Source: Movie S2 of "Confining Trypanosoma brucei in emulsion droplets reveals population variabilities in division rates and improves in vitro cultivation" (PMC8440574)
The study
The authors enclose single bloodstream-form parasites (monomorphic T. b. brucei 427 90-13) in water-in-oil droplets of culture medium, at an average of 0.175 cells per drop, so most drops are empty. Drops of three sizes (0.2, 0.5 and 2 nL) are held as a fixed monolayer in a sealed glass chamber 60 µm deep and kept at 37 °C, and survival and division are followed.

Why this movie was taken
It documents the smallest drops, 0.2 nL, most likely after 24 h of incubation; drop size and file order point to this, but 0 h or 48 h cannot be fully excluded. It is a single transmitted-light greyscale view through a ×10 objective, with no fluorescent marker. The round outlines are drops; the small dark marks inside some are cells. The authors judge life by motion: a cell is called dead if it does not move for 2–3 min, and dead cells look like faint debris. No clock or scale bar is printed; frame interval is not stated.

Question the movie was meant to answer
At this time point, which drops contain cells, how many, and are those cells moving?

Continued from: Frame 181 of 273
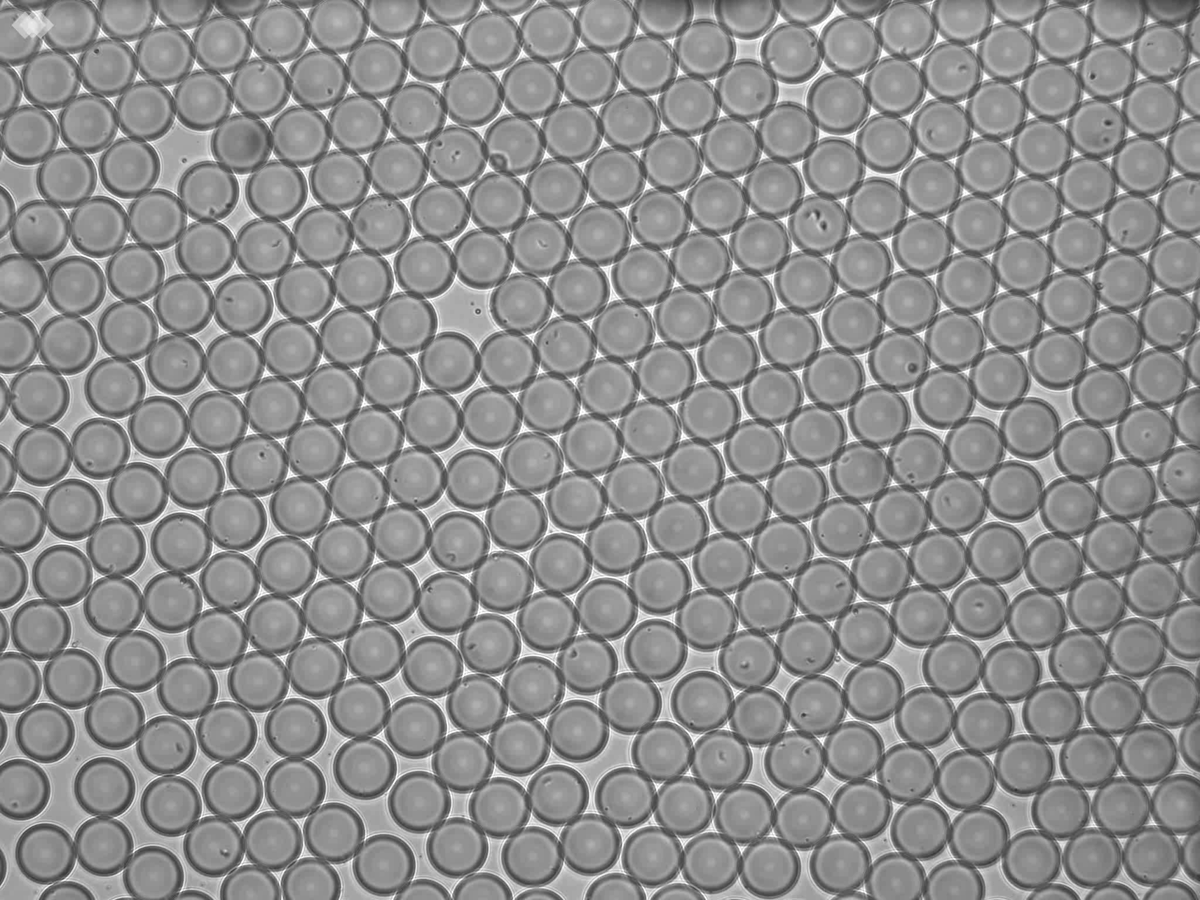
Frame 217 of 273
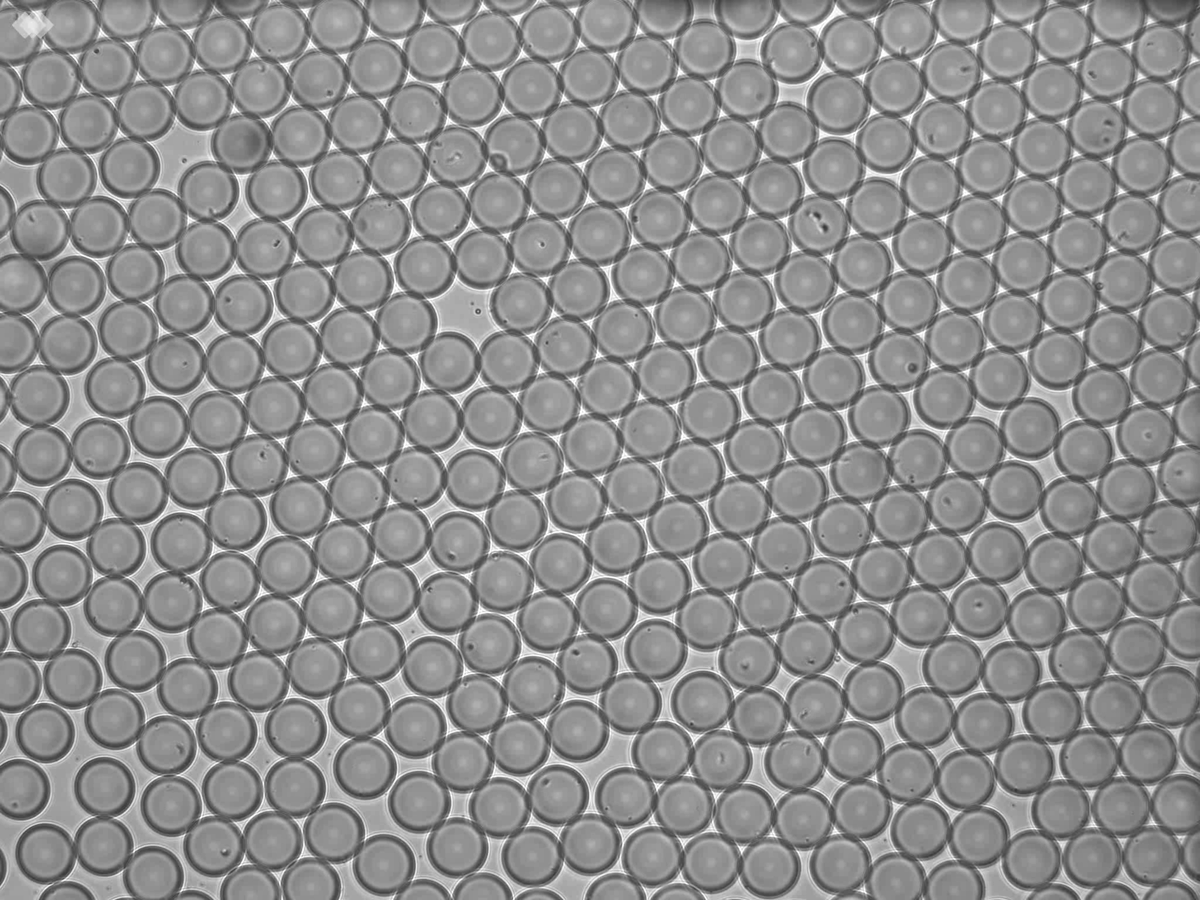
The motile trypanosomes still turn within their drops, and their activity does not let up even where a profile stays similar for a while. In the close-up, two neighboring cells shorten from streaks to compact dots early in the interval and then stay compact, as expected of cells tipping end-on. A third, in the drop above, straightens from a faint curve into a darker rod with two dense parts, and it keeps changing slightly at each frame, so it is not paused. It is no longer than the curve it came from, and no furrow or separation shows that it is dividing, so it is probably one cell coming into focus or bending.

At the upper right of the field, the moving body of the drop with two bodies lengthens again, which supports the earlier reading that it had turned end-on; its companion remains unchanged. Opposite changes across the field make a uniform focus shift unlikely as the main cause.

A similar profile held over many frames may mean that a cell is pressed against the drop's surface while its flagellum beats. The two cells of the shared drop stay together, and the round body is still immobile.

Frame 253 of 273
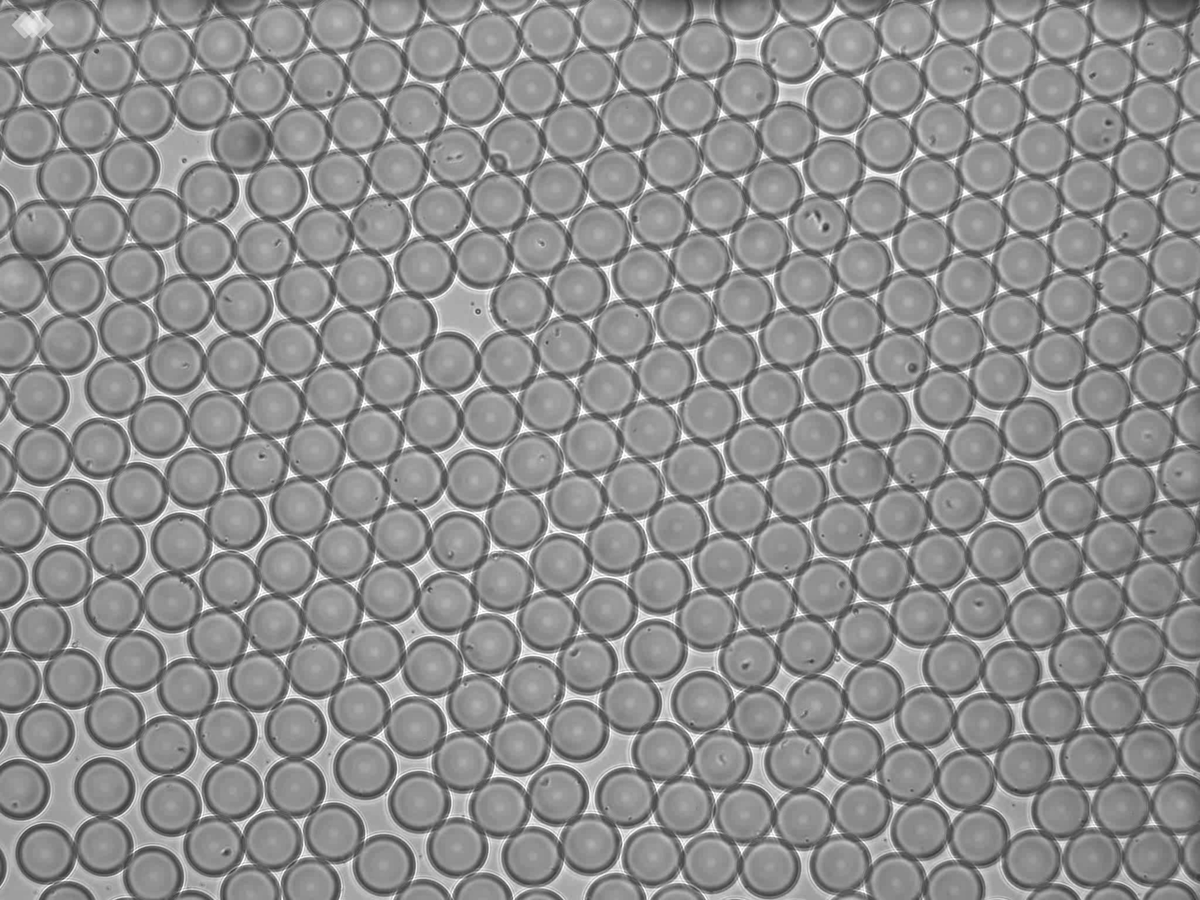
The trypanosomes keep turning, and the compact profiles of the last interval open out again. In the upper close-up, the rod with two dense parts thins into a slender, slanted streak. It is therefore more likely one cell tilting or bending than two bodies in contact. In the drop below it to the left, a compact cell lengthens slightly. The next cell down fades to a pale, hooked streak and ends as a short streak, which suits tumbling better than drift.

In the central drop, a hooked cell contracts to a dark dot, probably tipping end-on. At the upper right of the field, the moving body of the drop with two bodies shortens again, so repeated turning by one motile cell is the best reading; its companion still does not change and is probably not a live swimmer.

The longer cell of the two-cell drop folds more tightly but stays beside its neighbor, and no division is visible. The round body still does not move. These cells evidently still have ATP for beating, but that does not show they can grow.

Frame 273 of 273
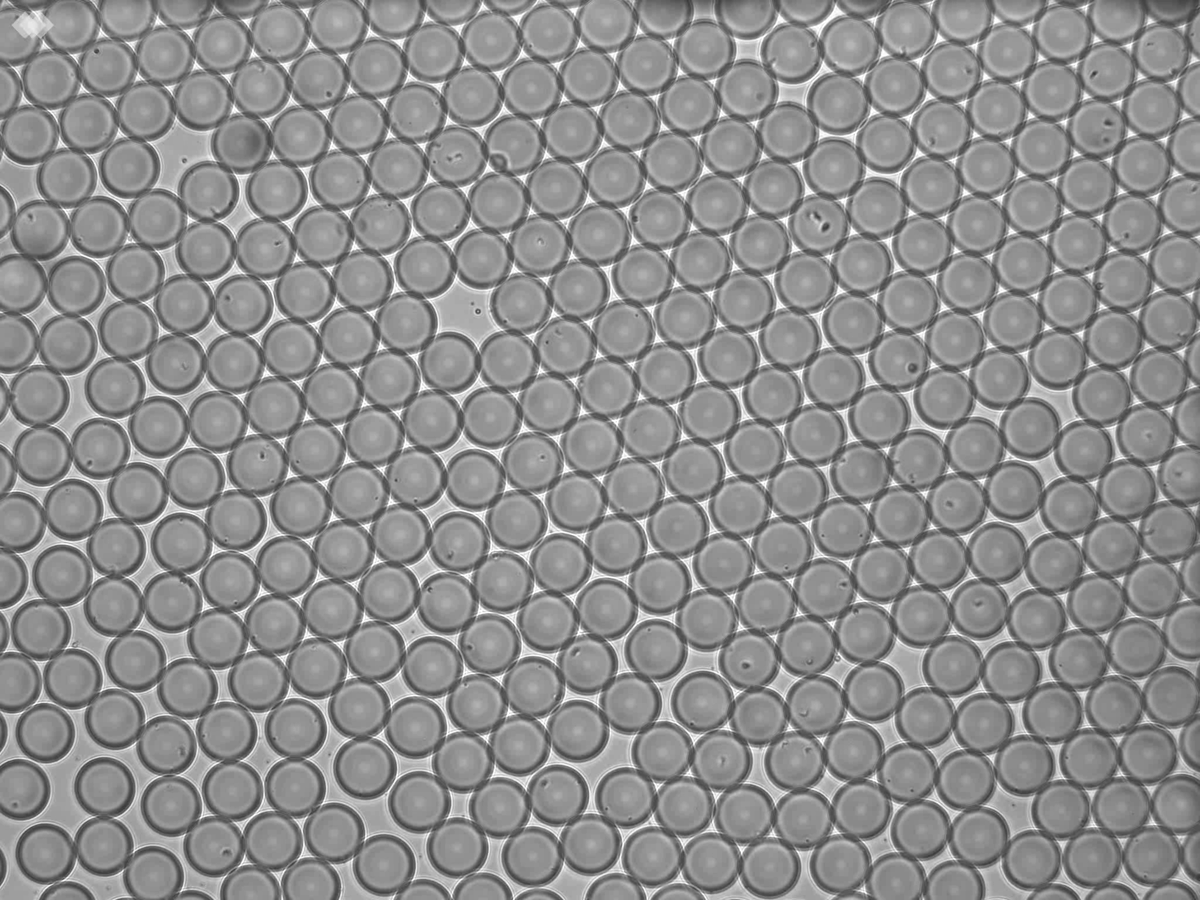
The motile trypanosomes keep bending and turning to the end of the movie, so flagellar beating has not run down. Toward the upper right of the field, one cell lengthens into a slanted streak, while another passes through a pale, upright streak and ends more compact. In the upper field left of center, the long wavy cell goes from nearly straight to kinked. Most cells have shifted only about 5 µm since the first frame, but a few have moved about a body length or slightly more, so beating does carry some cells slowly through their drops. The two cells of the shared drop stay together, and the round body is still immobile.

No division is visible, and occupancy does not require an earlier one. About 45 of 324 drops, or 14%, contain moving bodies, and about five of these seem to hold two. Random loading at 0.175 cells per drop predicts 16% occupied and about four or five drops with two or more. The parasites thus look much as loading alone would leave them, which fits the start of incubation better than a day of growth. The motionless specks stay unclassified.

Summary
Each occupied drop isolates bloodstream-form trypanosomes in 0.2 nL of medium, where glycolysis must supply the ATP for flagellar beating and growth. Because no clock is printed, times are frame numbers. The cells repeatedly changed between streak, hook and dot while staying in one part of their drop (frames 1–273), most likely by tumbling and bending. They changed slightly at every frame, and these changes added up to turns over tens of frames. Activity did not decline, and no swimmer clearly stopped. Most cells shifted only about 5 µm over the movie; a few moved about a body length.

The most conspicuous drop holds two cells that stayed together: one about 25 µm long that flexed and folded, and a compact neighbor. The drop left of center in the upper field holds one long wavy cell, whose two dark marks merge into one outline by frame 143, and a second cell at its rim. I saw no cell divide. The movie therefore shows continued activity in confinement, but neither growth nor its metabolic limits.

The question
About 45 of 324 drops (14%) contain moving bodies. Nearly all hold one, and about five seem to hold two. Random loading predicts 16% occupied and four or five drops with two or more. Exact counts remain unsafe at drop rims, where cells and debris look alike.

Nearly all clearly visible slender cells move. The round body, the second body in the upper-right drop and several edge specks do not. They cannot be called dead, because the frame interval is unknown and the movie may be shorter than the 2–3 min criterion.

This is most probably the start of incubation, not 24 h. Two other movies of the study show this same array of drops. In one, many drops that hold one cell here hold two or three bodies and many still move; in the other, almost none move (3 of 57 bodies within drops, against 29 of 34 here). The simplest order puts this movie first, the multiplied cells at 24 h and the still ones at 48 h. The still bodies also show that Brownian motion alone does not produce the turning seen here.

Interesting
1. Active cells turn without crossing their drops (frames 1–273). They may be tumbling in thin medium, as bloodstream forms do elsewhere (PMC4752354), or be held at the drop surface. Local turning is certain, its cause is not. Fast imaging at higher magnification, with thickened medium as a comparison, would separate these.

2. The two cells of the conspicuous drop stay together while one flexes (frames 1–273). Daughters loaded before separating, adhesion or chance closeness could explain this. Persistent closeness is clear, a physical link is only possible. Staining nuclei and kinetoplasts, or applying gentle flow to recovered cells, would test it.

3. The drop's glucose may set the later limit. With 25 mM glucose and about 0.1 pmol used per cell per hour (PMC6245841), a founder dividing every 6 h would exhaust its 5 pmol after about 15 h, at about six cells. That is the same order as the two or three bodies seen in the later movies, but waste, acid or oxygen could act first. My confidence is low. Varying glucose and buffer separately, with a viability dye, would tell them apart.

